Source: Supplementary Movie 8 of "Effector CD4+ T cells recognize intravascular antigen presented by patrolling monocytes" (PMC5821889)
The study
The authors use intravital multiphoton microscopy of kidney glomeruli in living, anaesthetised mice to ask how effector CD4+ T cells behave inside glomerular capillaries, with or without their antigen placed there.

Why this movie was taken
It is part of the work using a reporter of T-cell activation. OT-II T cells (specific for an ovalbumin peptide) were activated in culture, transduced with NFAT-GFP (green), stained with the cell dye CMTPX (red, shows the cytoplasm) and transferred into C57BL/6 mice given 8D1/pOVA, an antibody that carries the peptide to the glomerular basement membrane. NFAT1 moves from cytoplasm to nucleus when calcium rises after T-cell receptor engagement. Overlap of green and red appears yellow. Two movies are side by side: left, cells labelled cytoplasmic NFAT-GFP; right, nuclear NFAT-GFP. Both had 8D1/pOVA. The printed clock runs from 0:00 to about 9:30, read as min:s. Each panel has a scale bar, length not stated for this movie.

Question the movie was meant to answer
How do T cells with cytoplasmic and with nuclear NFAT-GFP behave over time in the glomerular capillaries?

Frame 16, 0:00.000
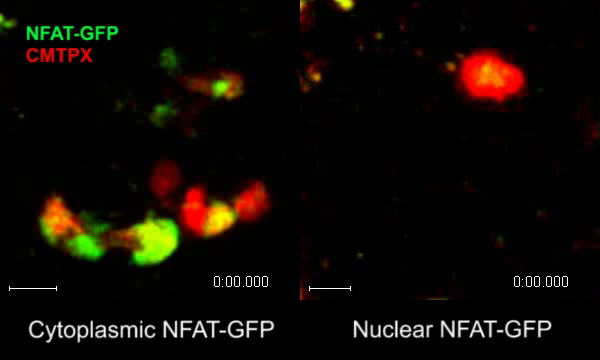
Effector CD4+ T cells are sitting inside glomerular capillaries, the narrow filtering loops where circulating leukocytes can stop, crawl on the endothelium and leave again. The vessel wall and any antigen-presenting cells are unlabelled, so only the T cells report on events. These OT-II cells recognise ovalbumin peptide on MHC class II, so peptide carried to the basement membrane by 8D1 must first be displayed by a local cell, probably an intravascular monocyte. Receptor engagement raises calcium, calcineurin strips phosphates from NFAT, and NFAT enters the nucleus. The movie asks whether that switch goes with a change in motility.

In the cytoplasmic panel, several T cells lie in a curved row, probably following a capillary loop. NFAT-GFP fills much of the broad cell bodies, overlapping CMTPX, and some cells are stretched or tapered, a shape suggestive of crawling, though one frame cannot show movement. Neighbours with CMTPX but little GFP are probably untransduced, so their signalling state is unreadable. In the nuclear panel, a single compact, rounded T cell has NFAT-GFP concentrated centrally within a CMTPX-rich rim, consistent with nuclear NFAT and recent calcium signalling. CMTPX is too bright in this cell to outline the nucleus, so the compartment is inferred from the GFP pattern. Antigen was supplied in both mice, so the cytoplasmic cells are probably not signalling strongly at present despite its presence.

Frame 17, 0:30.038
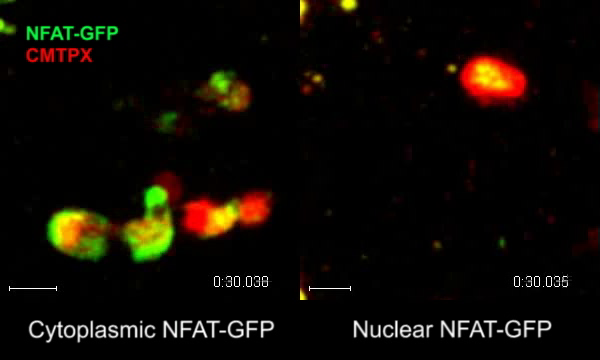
The T cells with cytoplasmic NFAT are remodelling their bodies within half a minute while mostly staying in the same capillary stretch. The bent cell at one end of the row has gathered into a broad, rounded body with NFAT-GFP brightest toward its edge, as expected if NFAT is still kept out of the nucleus. Its neighbour's tapered extension has thinned to a faint CMTPX bridge between the two, and the neighbour now bears a rounded, GFP-rich knob on a narrow neck, reaching toward a dim CMTPX-labelled cell. The knob is probably a new protrusion driven by actin growth or cortical pressure, though an overlapping cell could look similar. Because adjacent cells change shape differently, tissue motion alone cannot explain this, although focus shifts may add to it.

Farther along the probable loop, a cell that was stretched across a bright GFP patch draws together into a rounder body on one side of it. These cells are probing their surroundings, but this interval does not show sustained crawling.

The nuclear-NFAT cell barely moves and changes its outline only slightly. Its GFP stays central inside the CMTPX rim, consistent with NFAT remaining nuclear; one cell over 30 seconds cannot yet establish arrest.

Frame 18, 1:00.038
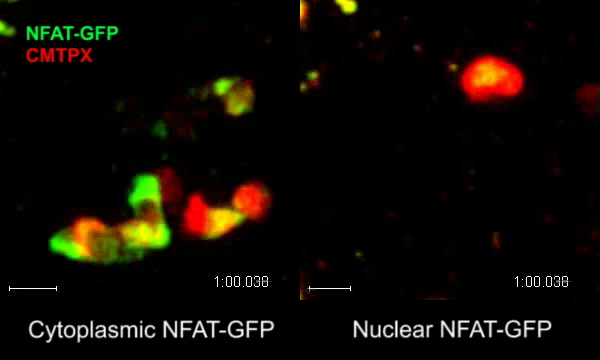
The T cell with the GFP-rich knob is pushing cytoplasm into that protrusion, which in half a minute has widened into a blunt lobe beside the dim CMTPX-labelled cell while the opposite side of the body has pulled in. This favours a growing protrusion over a chance overlap, probably driven by actin at the front and myosin contraction behind. The GFP-poor patch below the lobe may be the nucleus, which would fit NFAT still being held in the cytoplasm.

The rounded cell at the end of the row has begun to travel. Its CMTPX-rich region has moved steadily toward the neighbour since 0:00, by about half a scale-bar length, with a GFP-poor, probably nuclear region ahead of it. The far end has hardly advanced and now tapers to a GFP-rich tip, as a trailing end would. The gap between the two cells has closed; they may be touching, or only overlapping in depth within the capillary. The lobed neighbour reshapes without clearly travelling.

The nuclear-NFAT cell holds its position and compact form, its outline becoming a smoother oval. Its GFP remains central, giving no sign of NFAT export.

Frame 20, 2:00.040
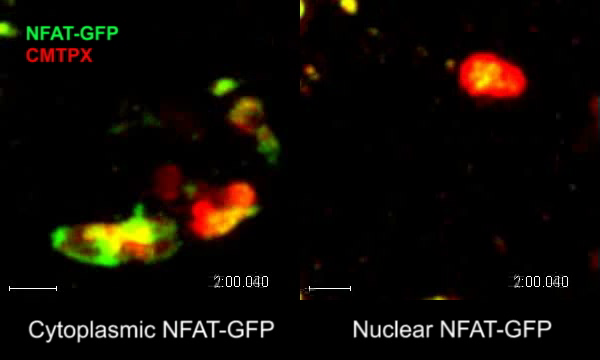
The T cell with the GFP-rich lobe has extended and then withdrawn it: the lobe first narrowed and lengthened past the dim CMTPX-labelled cell, then within about 30 seconds collapsed to a short stub, its cytoplasm apparently drawn back into the row. Actin growth followed by myosin-driven retraction probably underlies this, and the dim cell stayed behind, so any contact was brief.

The CMTPX-rich body of the end cell meanwhile keeps moving the same way, with a GFP-poor region ahead of it, and passes alongside or beneath the lobed cell until the two merge in projection at 2:00. This is sustained crawling rather than reshaping in place. The earlier GFP-poor patch did not persist in the stalk, which weakens its reading as a nucleus there. The clustered bodies now show several GFP-poor areas bordered by GFP, fitting nuclear exclusion, although overlapping cells blur ownership.

Farther along the probable loop, another T cell has shifted away from the bright GFP patch and has a GFP-containing extension ahead of it, suggesting short-range crawling.

The nuclear-NFAT cell tapers slightly on one side but stays put, its GFP still enclosed by CMTPX.

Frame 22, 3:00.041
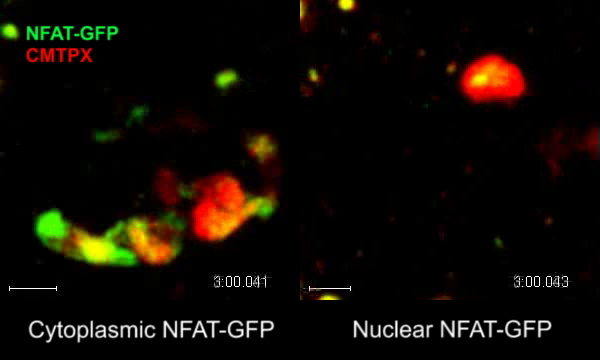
The T cells with cytoplasmic NFAT are now crawling as well as reshaping, and two have probably passed each other. Along the probable capillary loop, the cell with a forward extension first stretches into a thin strand, then carries its rear body along the curve, while its GFP-containing front reaches the CMTPX-rich cells. The GFP patch behind it stays put, so whole-tissue drift is an unlikely cause. This strengthens the earlier suggestion of short-range crawling, probably by actin-driven extension at the front and myosin contraction at the rear.

The clustered bodies resolve into an elongated, GFP-rich cell at the end of the row and a rounded, GFP-poorer one nearer the loop, each with GFP-poor areas bordered by GFP. Their GFP levels are the reverse of the order at the start, so the former end cell has probably crossed to the loop side, about two scale-bar lengths in three minutes, and the formerly lobed cell has moved the other way. A GFP-rich tip stayed near the row's end during the crossing, so an exchange of cells is likely, not certain. The elongated cell's outer tip swells into a GFP-rich bulb while the old side protrusion shrinks to a thin remnant, so protrusion has shifted to the opposite end.

The nuclear-NFAT cell changes from tapered to domed without leaving its place. Its GFP remains inside the CMTPX rim, though more unevenly distributed; slight focus change could explain this. Holding position therefore does not mean an inactive cortex.

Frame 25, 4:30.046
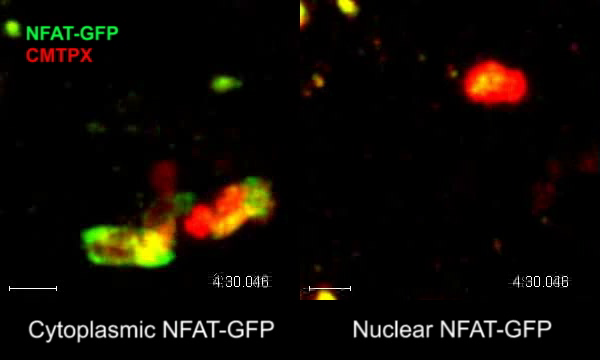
The T cells with cytoplasmic NFAT keep crawling, and one reverses direction. The elongated cell first pulls away from its rounded neighbour, leaving a thin tether that suggests lingering adhesion. It then extends a GFP-rich front back toward the neighbour, and finally hauls in the bulbed end as its whole body shifts that way. That bulb was therefore not a lasting new front: it ended as the rear, probably drawn in by myosin contraction. As the two cells separate, each shows a GFP-poor interior ringed by GFP, stronger evidence for nuclear exclusion. The neighbour also stretches toward the dim CMTPX-labelled cell, and by the end the pair touch or overlap again.

Farther along the loop, the crawling cell's trailing strand shortens and disappears while GFP broadens beside the CMTPX-rich cells, consistent with rear retraction.

The nuclear-NFAT cell becomes slightly two-lobed but stays in place. Its GFP is more diffuse and off-centre yet still rimmed by CMTPX, so clear export is not evident. Four and a half minutes in one spot strengthens the case for arrest in this cell, without showing that signalling caused it.

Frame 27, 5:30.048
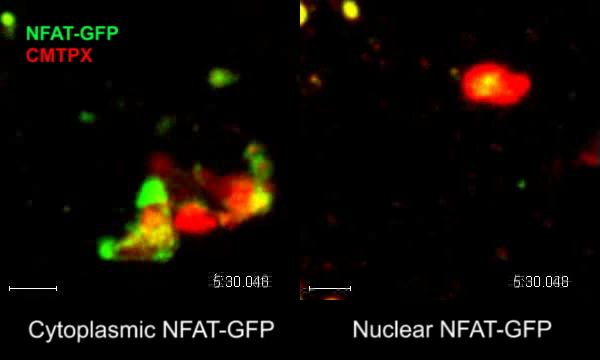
The T cells with cytoplasmic NFAT switch from bunching up to strong outward extension. The elongated cell first draws in its far end, packing the pair into a compact mass. Over the next half minute, a blunt, GFP-rich lobe surges from the pair toward the dim CMTPX-labelled cell, while a small GFP-rich knob stays at the opposite end of a narrowing body. The region just behind the lobe is rich in CMTPX and lower in GFP, as the rounded cell's cytoplasm was before the pair closed up, so the lobe is probably that cell's. The knob borders an interior low in both GFP and CMTPX, a likely nucleus, and probably belongs to the elongated cell. The pair overlap, so one polarised cell with a leading lobe and a trailing tail is not excluded. The lobe contains little CMTPX, perhaps because it is thin, organelle-poor cytoplasm.

Farther along the loop, the two CMTPX-rich cells draw apart, the GFP-labelled cell sends out a thin, beaded process, and a faint CMTPX-labelled extension appears nearby, so probing continues there too.

The nuclear-NFAT cell stays put. Its GFP is again compact in the main body, while its small side lobe contains only CMTPX. This fits retained nuclear NFAT and suggests that the earlier diffuse look was not export.

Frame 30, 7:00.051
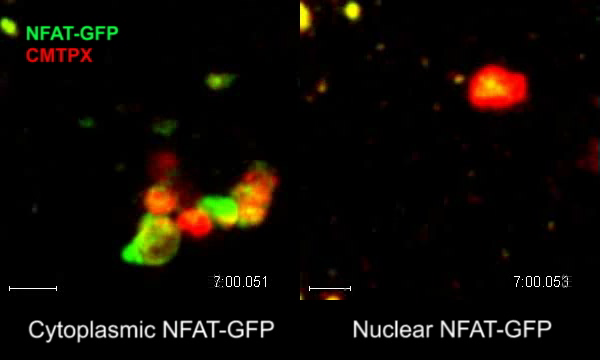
The T cells with cytoplasmic NFAT redirect their protrusions within tens of seconds. The GFP-rich lobe first swings away from the dim CMTPX-labelled cell and then disappears. A new GFP-rich extension crosses the neighbouring CMTPX-rich cell in the opposite direction, reaching the cells farther along the probable loop by the end. This may be one cell rapidly moving its actin-driven front, but ownership is uncertain because a rounded, CMTPX-rich body stays behind with no clear link to the extension.

The lower cell pulls in its knob, rounds up, then pushes a GFP-rich lobe out again on that side, while the rounded, CMTPX-rich body separates from it. This strengthens the reading that the 5:30 knob and lobe belonged to two cells. The lower cell's GFP-poor interior ringed by GFP supports continued nuclear exclusion. In the loop, the beaded process withdraws as its cell broadens.

The nuclear-NFAT cell largely draws in its side lobe and becomes more compact, but stays in place with GFP central. Seven minutes without displacement strengthens the contrast in motility.

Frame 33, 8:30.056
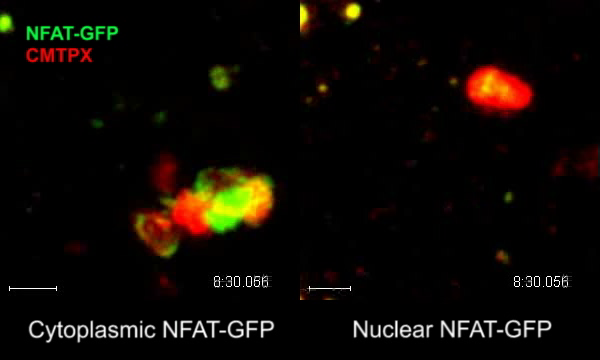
The T cells with cytoplasmic NFAT are gathering farther along the probable capillary loop. The GFP-rich extension broadens into a large body overlapping the CMTPX-rich cells there. The rounded, CMTPX-rich body left behind earlier then moves the same way, between 7:30 and 8:30, until it merges in projection with its neighbour. This fits a rear following its front, probably through myosin contraction, and somewhat strengthens the one-cell reading, although two cells crawling in sequence would look similar. The dim CMTPX-labelled cell stays behind, so bulk tissue drift is unlikely.

The lower cell loses its GFP-rich lobe by 8:00 and then shrinks to a thin GFP rim around a GFP-poor interior. A similar rimmed profile emerges beside the gathering cells. Both fit continued nuclear exclusion, though the lower cell's shrinkage may partly reflect its leaving the focal plane.

The nuclear-NFAT cell stretches one end outward while its opposite edge stays anchored. Its GFP remains in the main body, so this is shape change without translocation.

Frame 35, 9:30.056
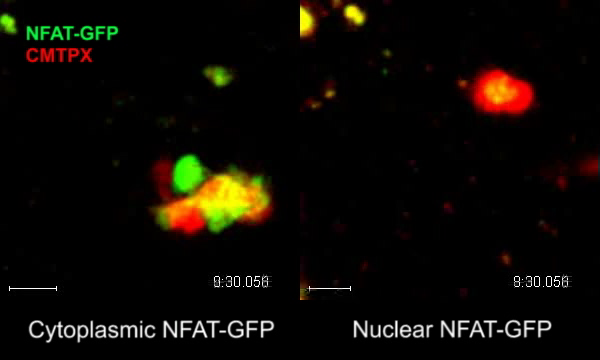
The T cells with cytoplasmic NFAT finish as they began, reshaping and extending rather than settling. Between 8:30 and 9:00, a small GFP-rich bump appears on the gathered cells, and by 9:30 a large, smooth, GFP-rich lobe stands beside the dim CMTPX-labelled cell. The preceding bump favours rapid outgrowth, by actin or cortical pressure, although a poorly dyed cell entering the focal plane could look similar. Like the 5:30 lobe it contains little CMTPX, so it is probably organelle-poor cytoplasm. The group is therefore probing back toward a site it had left. The lower, GFP-rimmed cell loses its ring and merges in projection with the CMTPX-rich neighbour, so its NFAT location is no longer readable.

The nuclear-NFAT cell retracts its stretched end and rounds up in place, its GFP compact within a thick CMTPX rim. Over nine and a half minutes, nuclear NFAT accompanies arrest and cytoplasmic NFAT accompanies local crawling. With one nuclear-NFAT cell, this shows association, not cause.

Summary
Effector CD4+ T cells patrol glomerular capillaries and can recognise peptide shown by local MHC class II-bearing cells. Receptor-driven calcium activates calcineurin, which sends NFAT into the nucleus, so NFAT-GFP position reports recent signalling. T cells with cytoplasmic NFAT reshaped and crawled throughout: a lobe grew by 1:00 and withdrew by 2:00 while the cell at the end of the row crawled toward and probably past the lobed cell. By 3:00 another had crawled along the probable loop, and by 4:30 the elongated cell had reversed direction. Fronts were redirected between 5:30 and 7:00. By 8:30–9:30 GFP-labelled cells that began at one end of the row had gathered toward the other and were extending again; the group's GFP centre moved nearly two scale-bar lengths between 4:00 and 9:00. Interiors low in both GFP and CMTPX and ringed by GFP, clearest at 4:30 and 7:00, fit nuclear exclusion. The nuclear-NFAT T cell kept central GFP within a CMTPX rim and only remodelled its edge. Its displacement, about half a scale bar over the movie, is matched by nearby spots, so it is probably tissue drift. Actin extension and myosin retraction probably drive the shape changes; neither was labelled.

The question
The movie answers this partly. T cells with cytoplasmic NFAT-GFP stay in the capillary area but crawl, reverse and repeatedly send out protrusions, as comparing 0:00, 1:00, 4:30, 7:00 and 9:30 shows. The T cell with nuclear NFAT-GFP stays in place, with modest shape changes and central GFP in the same frames. The contrast is clear, but rests on one nuclear-NFAT cell and an overlapping group whose identities are often uncertain. No cell visibly switches NFAT state, so the movie cannot show whether signalling precedes or causes arrest. In other work NFAT leaves the nucleus slowly, with a half-time of about 20 minutes [PMC9942117], longer than this movie, so nuclear GFP may record past signalling.

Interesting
First, GFP-rich lobes with little CMTPX appear within tens of seconds (1:00, 9:30). They could be organelle-poor protrusions or blebs, or poorly dyed cells entering focus. The lobes are clear, their nature is not (moderate to low confidence). Fast z-stacks with membrane and F-actin reporters would distinguish these.

Second, a dim CMTPX-labelled cell without readable GFP stays put beside the moving cells. It may be arrested by adhesion, trapped, or signalling unseen. Its stability is fairly certain, its cause unknown. A calcium reporter in every transferred cell, plus integrin blockade, would test this.

Third, cytoplasmic-NFAT cells repeatedly meet, two probably pass one another between 1:00 and 3:00, and they end gathered together. This may reflect T cell–T cell adhesion, a shared attractant or antigen-presenting cell, or just capillary geometry. Passing suggests that early contact did not hold those two together. Confidence in gathering is moderate, in attraction low. Labelled vessels and monocytes, tracking against randomised paths, and LFA-1 or chemokine-receptor blockade could separate these.

